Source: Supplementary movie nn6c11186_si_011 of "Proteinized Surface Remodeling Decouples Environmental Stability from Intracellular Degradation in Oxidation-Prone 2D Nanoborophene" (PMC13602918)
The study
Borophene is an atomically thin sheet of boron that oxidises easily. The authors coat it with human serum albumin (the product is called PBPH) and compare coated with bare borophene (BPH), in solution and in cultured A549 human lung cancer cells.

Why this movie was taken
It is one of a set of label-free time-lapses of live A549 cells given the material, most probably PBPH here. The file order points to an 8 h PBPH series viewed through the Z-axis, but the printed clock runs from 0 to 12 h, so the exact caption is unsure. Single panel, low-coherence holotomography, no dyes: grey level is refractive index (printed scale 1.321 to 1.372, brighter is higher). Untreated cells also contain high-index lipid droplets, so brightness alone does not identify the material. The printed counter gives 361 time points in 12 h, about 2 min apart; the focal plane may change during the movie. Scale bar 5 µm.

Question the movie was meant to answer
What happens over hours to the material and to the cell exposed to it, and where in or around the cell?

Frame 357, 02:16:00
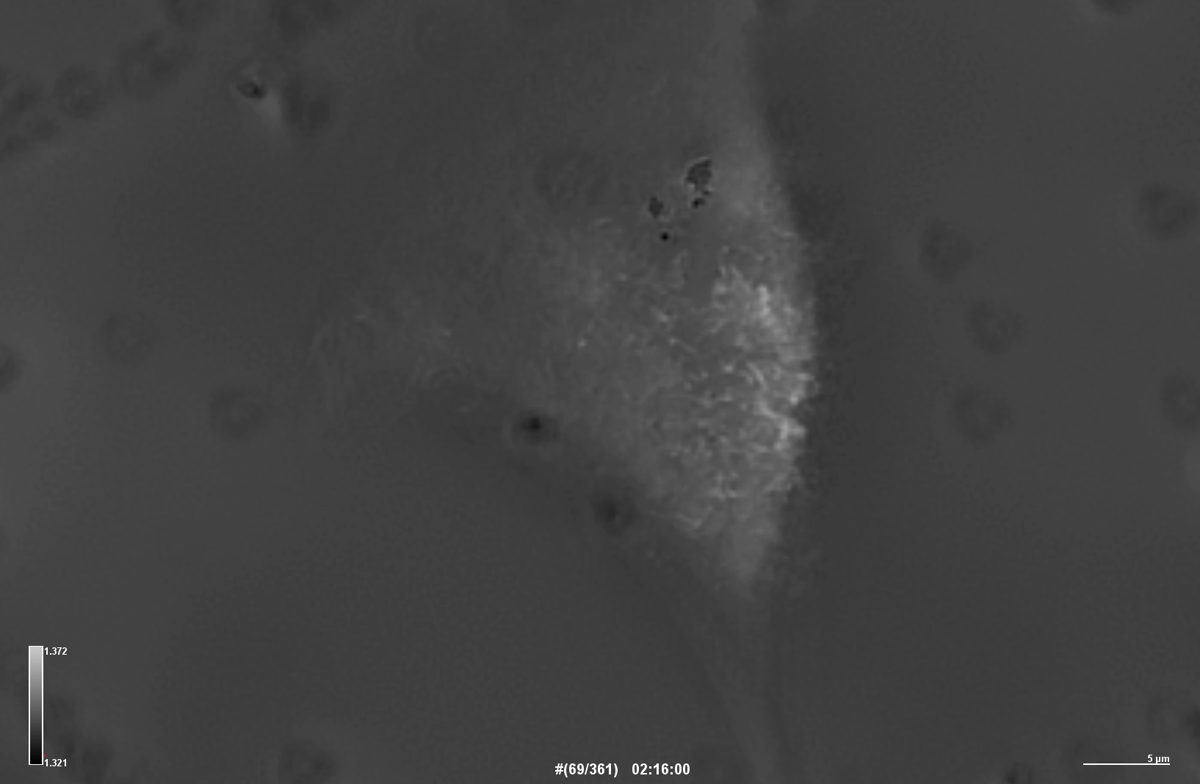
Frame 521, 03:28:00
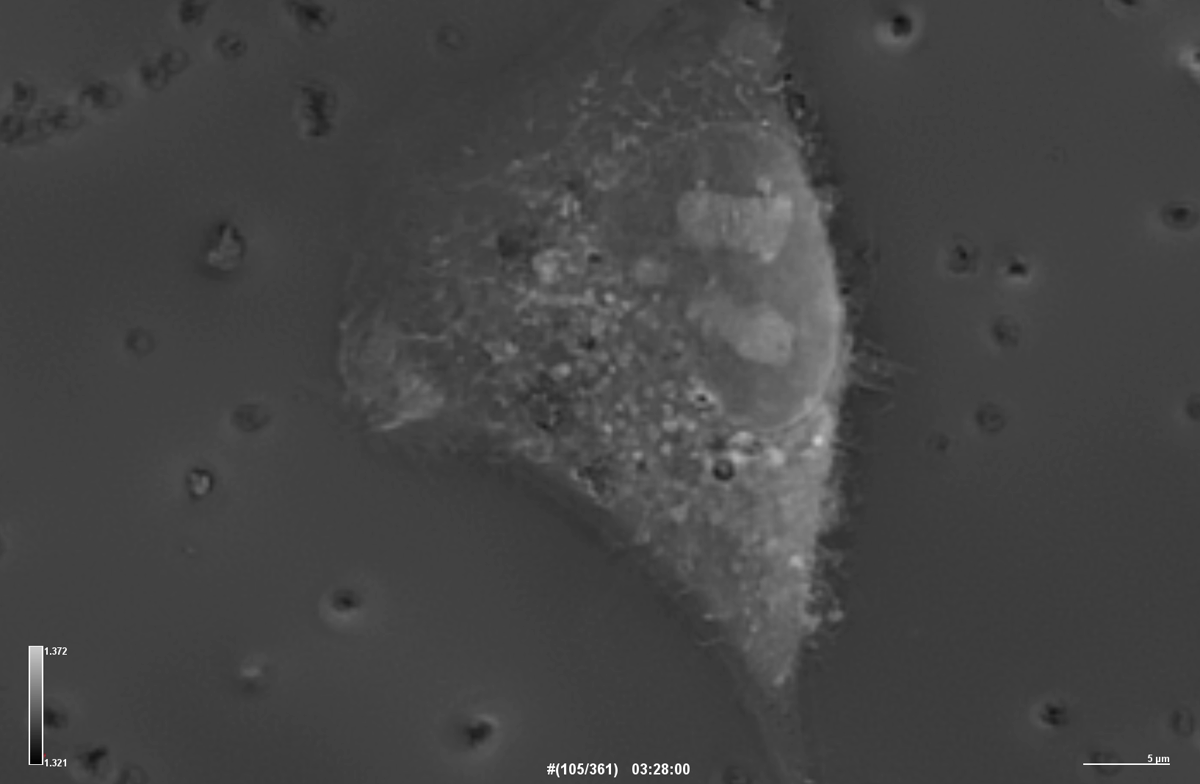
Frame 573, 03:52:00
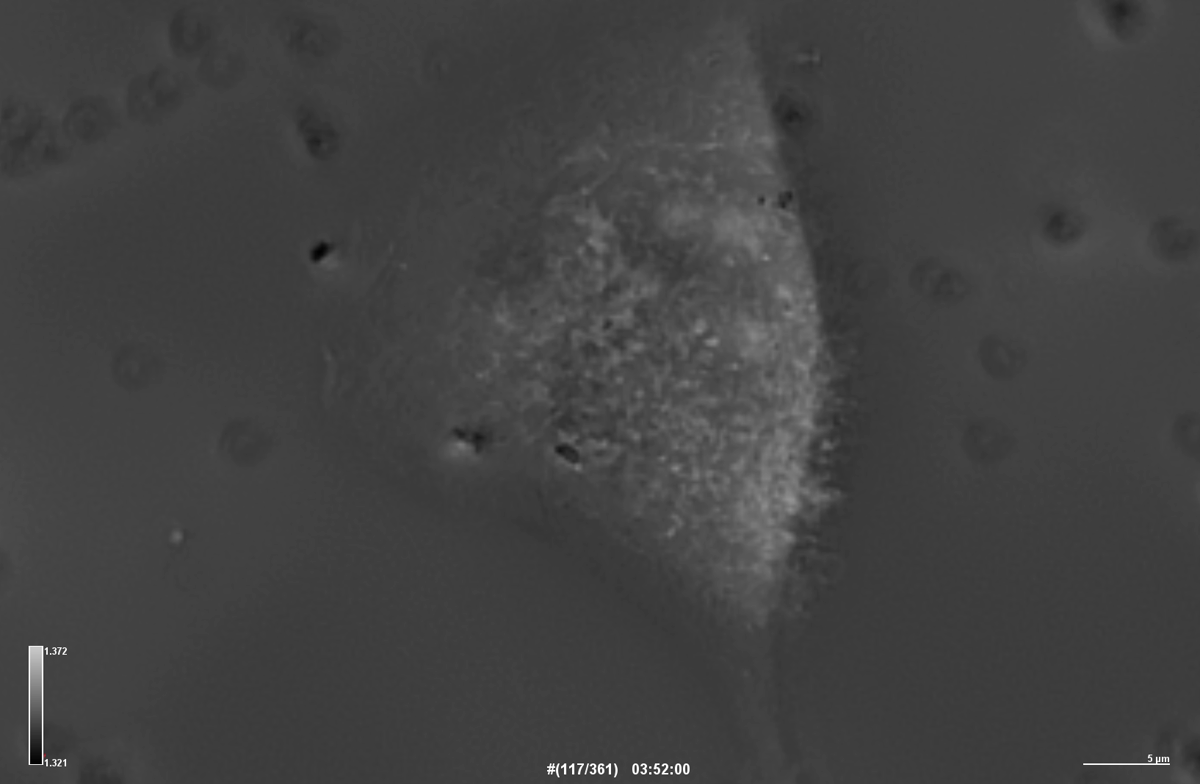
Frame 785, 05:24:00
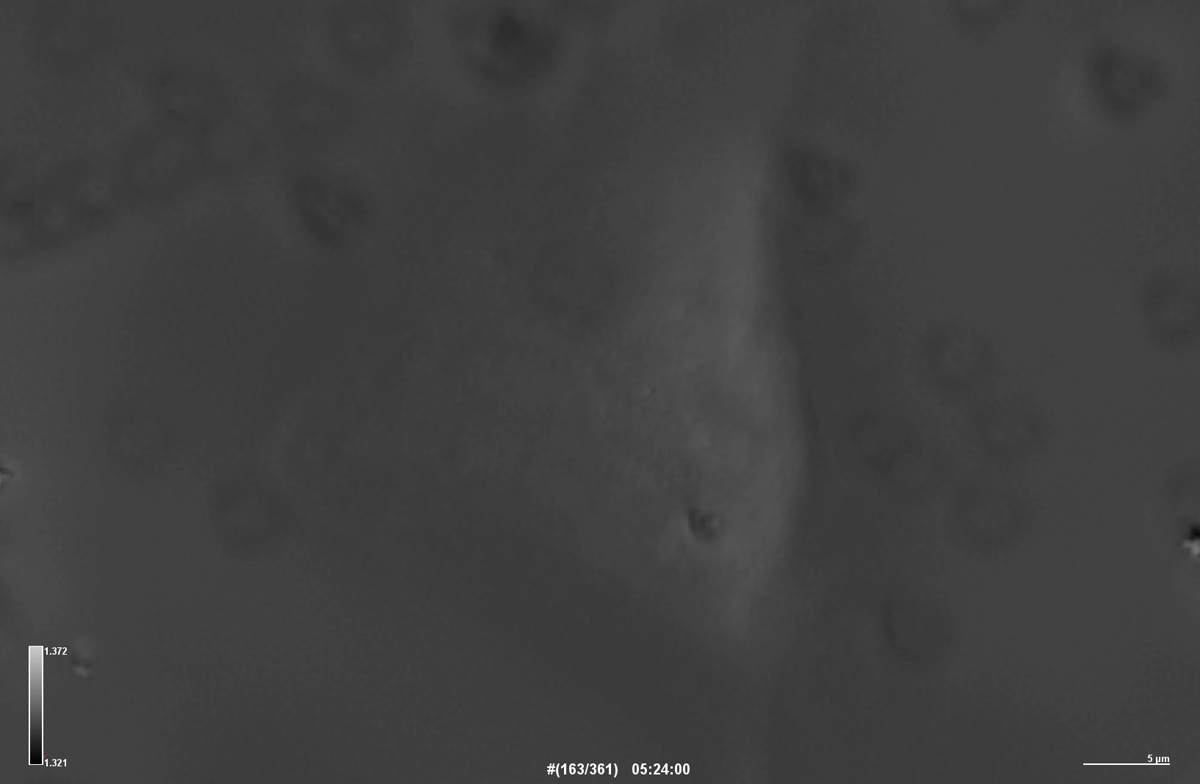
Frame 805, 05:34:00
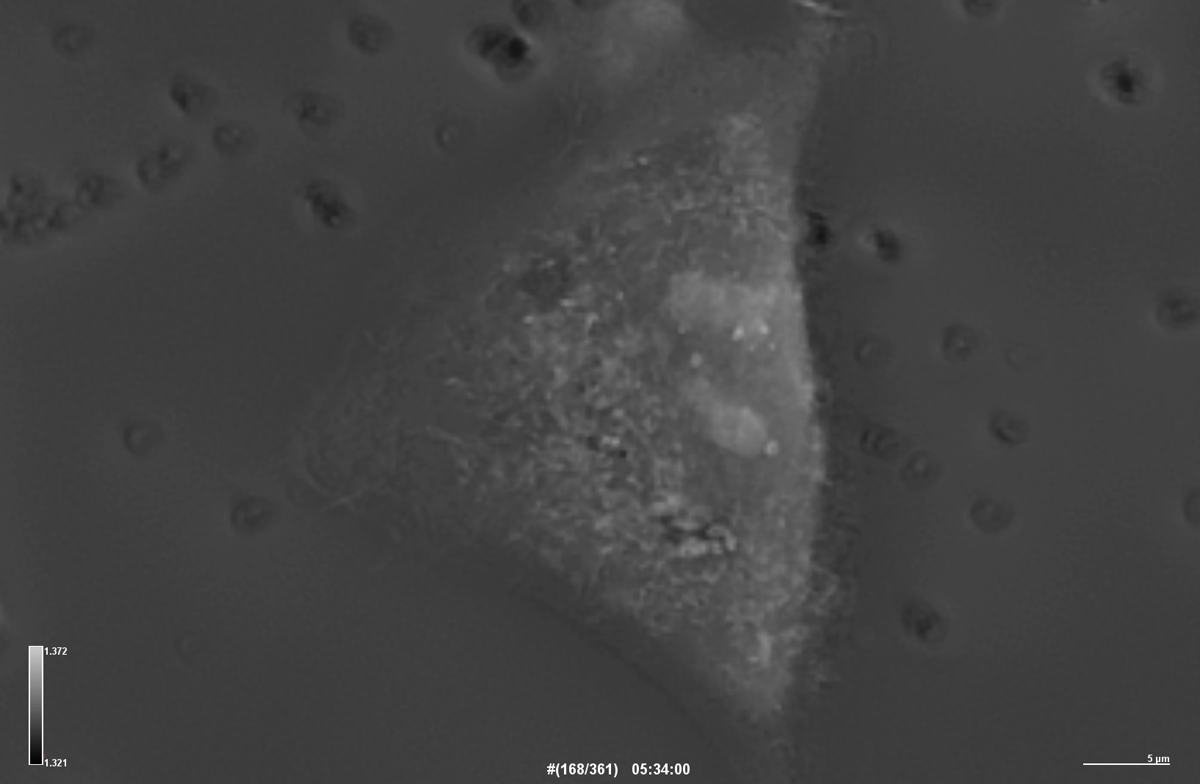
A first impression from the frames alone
Clusters starting at different places on the surface end up at the same flank. Seen: the cluster over the nucleus breaks into pieces and reaches the microvillar flank by about 03:10-03:28. A cluster from the opposite, tail-edge side then crosses about 7 µm toward the same flank between about 04:06 and 05:10, and a compact particle, probably the same one, reaches that margin by about 07:24. Aggregates remain along this flank to the end. Established: cells can sweep crosslinked surface ligands into a cap by cortical actomyosin flow. Inference: the cell may be clearing poorly ingested aggregates to one surface domain instead of internalising them. The later local reversals argue for a loose trap at the margin rather than a one-way conveyor. Identity across focus changes is uncertain.

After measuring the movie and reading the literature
Particles ride across the cell's roof to one side
In one lung cancer cell, the two clumps of material that could be followed on its upper surface each crept 12-15 micrometres sideways over 3-5 hours and slipped over the same long steep side, but 18 micrometres apart, as expected for slow backward flow of the cell's outer layer rather than for gathering at a special spot.

What could not be tested comes first: no actin label, inhibitor, inert bead or inside/outside test exists in these movies, and two clusters chosen because they ended at one side cannot show that the side is special.

The movie follows one A549 cell for 12 h. It protrudes to the left early on, and its nucleus lies against a steep, microvilli-covered right wall. Dark aggregates, presumably the added borophene, lie on the glass and on the cell.

The movement is real. The field was panned several times, so I registered frames to particles on the glass and measured against a nucleolus. Cluster A crosses from 9 µm left to 2.5 µm right between 12 and 206 min; its main piece and a fragment go over the edge about 35 min apart. Cluster B crosses from 10 µm left to 5 µm right between 171 and 452 min; it splits, and the half that could be followed tips over the same wall and stays there for hours. Thus 2 of 2 tracked clusters crossed, with 35 of 47 ten-minute steps flankward.

'Convergence' is the wrong word, however. Both start on the left, about 8 µm apart, and end about 18 µm apart along the wall: a roughly parallel sweep that spreads. A third aggregate on the roof was not seen to cross, another particle reached the wall straight from the medium, and pieces at the wall return onto the roof by about 5 µm. In the other movies, one-flank collection was found in 0 of 5; in 008 aggregates stay at one margin or gather above the nucleus.

The ordinary explanation fits. Objects bound to a cell's upper surface are carried rearward from protruding edges by actin flow, and 0.05-0.06 µm/min is the slow end of published lamellar flow. One bare-borophene aggregate in another movie moves from about 21 to 3 µm from a nucleolus in about 3 h, so the albumin coat is probably not required, though that rests on a single particle. The driver is inferred; in detached Dictyostelium surface beads did not follow cortical flow. Clearance 'instead of internalising' is untested, and spread endpoints speak against a cap.

The paper's text describes uptake, inclusions and degradation; I found no mention of travel on the outer surface, and Figures 8 and 9 could not be opened. Virus carried to the cell body before entry is close precedent. This is a new example of a known behaviour, useful mainly as a caution that aggregates at the margin or above the nucleus may still be outside the cell.

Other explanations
1. Panning or whole-cell movement: both real and both inflate raw tracks, but motion remains relative to the nucleolus. 5% as full explanation.
2. Undirected wandering or rolling with chance endpoint. Step bias (15/19, 20/28; t about 3.2 and 2.9, but autocorrelated, waypoint-guided and selected) argues against pure wandering of these two. 15% for the motion; that the shared side is chance is quite plausible (about 45%), since with two clusters only left/right is at stake.
3. Downhill sliding or medium flow: clusters start at low edges and cross higher roof, static glass particles do not follow; the last slip over the wall may be gravity-assisted. 5-10% for the whole path.
4. Intracellular vesicle transport: sharp in microvillar planes and emerging outside the outline; 5% for the tracked pieces. Dark objects at mid-height near the nucleus were not resolved.
5. Direct arrival from the medium: true of one flank particle (about 314 min), possible for part of the later upper-flank clump; not for A, its fragment or tracked B.
6. Active clearance into a cap: predicts gathering at one place; the endpoints are 18 µm apart. Not excluded, about 8%.

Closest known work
Nearest: PMC5299216 (opened; passages): its introduction states that a small object bound near the cell edge is carried over the surface toward the nucleus with retrograde actin; its own poly-lysine beads on Swiss 3T3 lamellipodia depend on actin turnover. Same: extracellular cargo, rearward. Differs: defined bead, lamellipodium.
PMC2535565 (opened; passages): lamellar flow 0.05-2.5 µm/min. Same rate; internal flow, not dorsal cargo.
PMC2518865 (opened; passages): papillomavirus particles carried along protrusions to the HeLa cell body before entry. Differs: virus, filopodia.
PMC12849310 (opened; passages): counterexample, beads do not follow flow.
PMC12914502 (opened; passages): holotomography of nanoparticle uptake; no surface transport in the passages read.
Left as new: only the material, and that in one cell cargo continues past the nucleus and over the far wall. I found no such report in 7 searches, a limited search; classic work of the 1970s was not read.

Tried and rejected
Raw-coordinate tracking (field pans). Fully automatic dark-spot linking (25,192 detections swamped by cell texture), replaced by waypoint-guided refinement. A first registration script gave no output. A random-walk p-value for the shared endpoint was not attempted: two clusters, selected after the result. One-flank collection was looked for in movie 008 in nucleolus-centred frames and not found. In the bare-borophene movie the automatic nucleolus mark jumped in some frames; start and end distances use frames where it sat correctly and allow for the zoom change (bar 74 to 92 px).

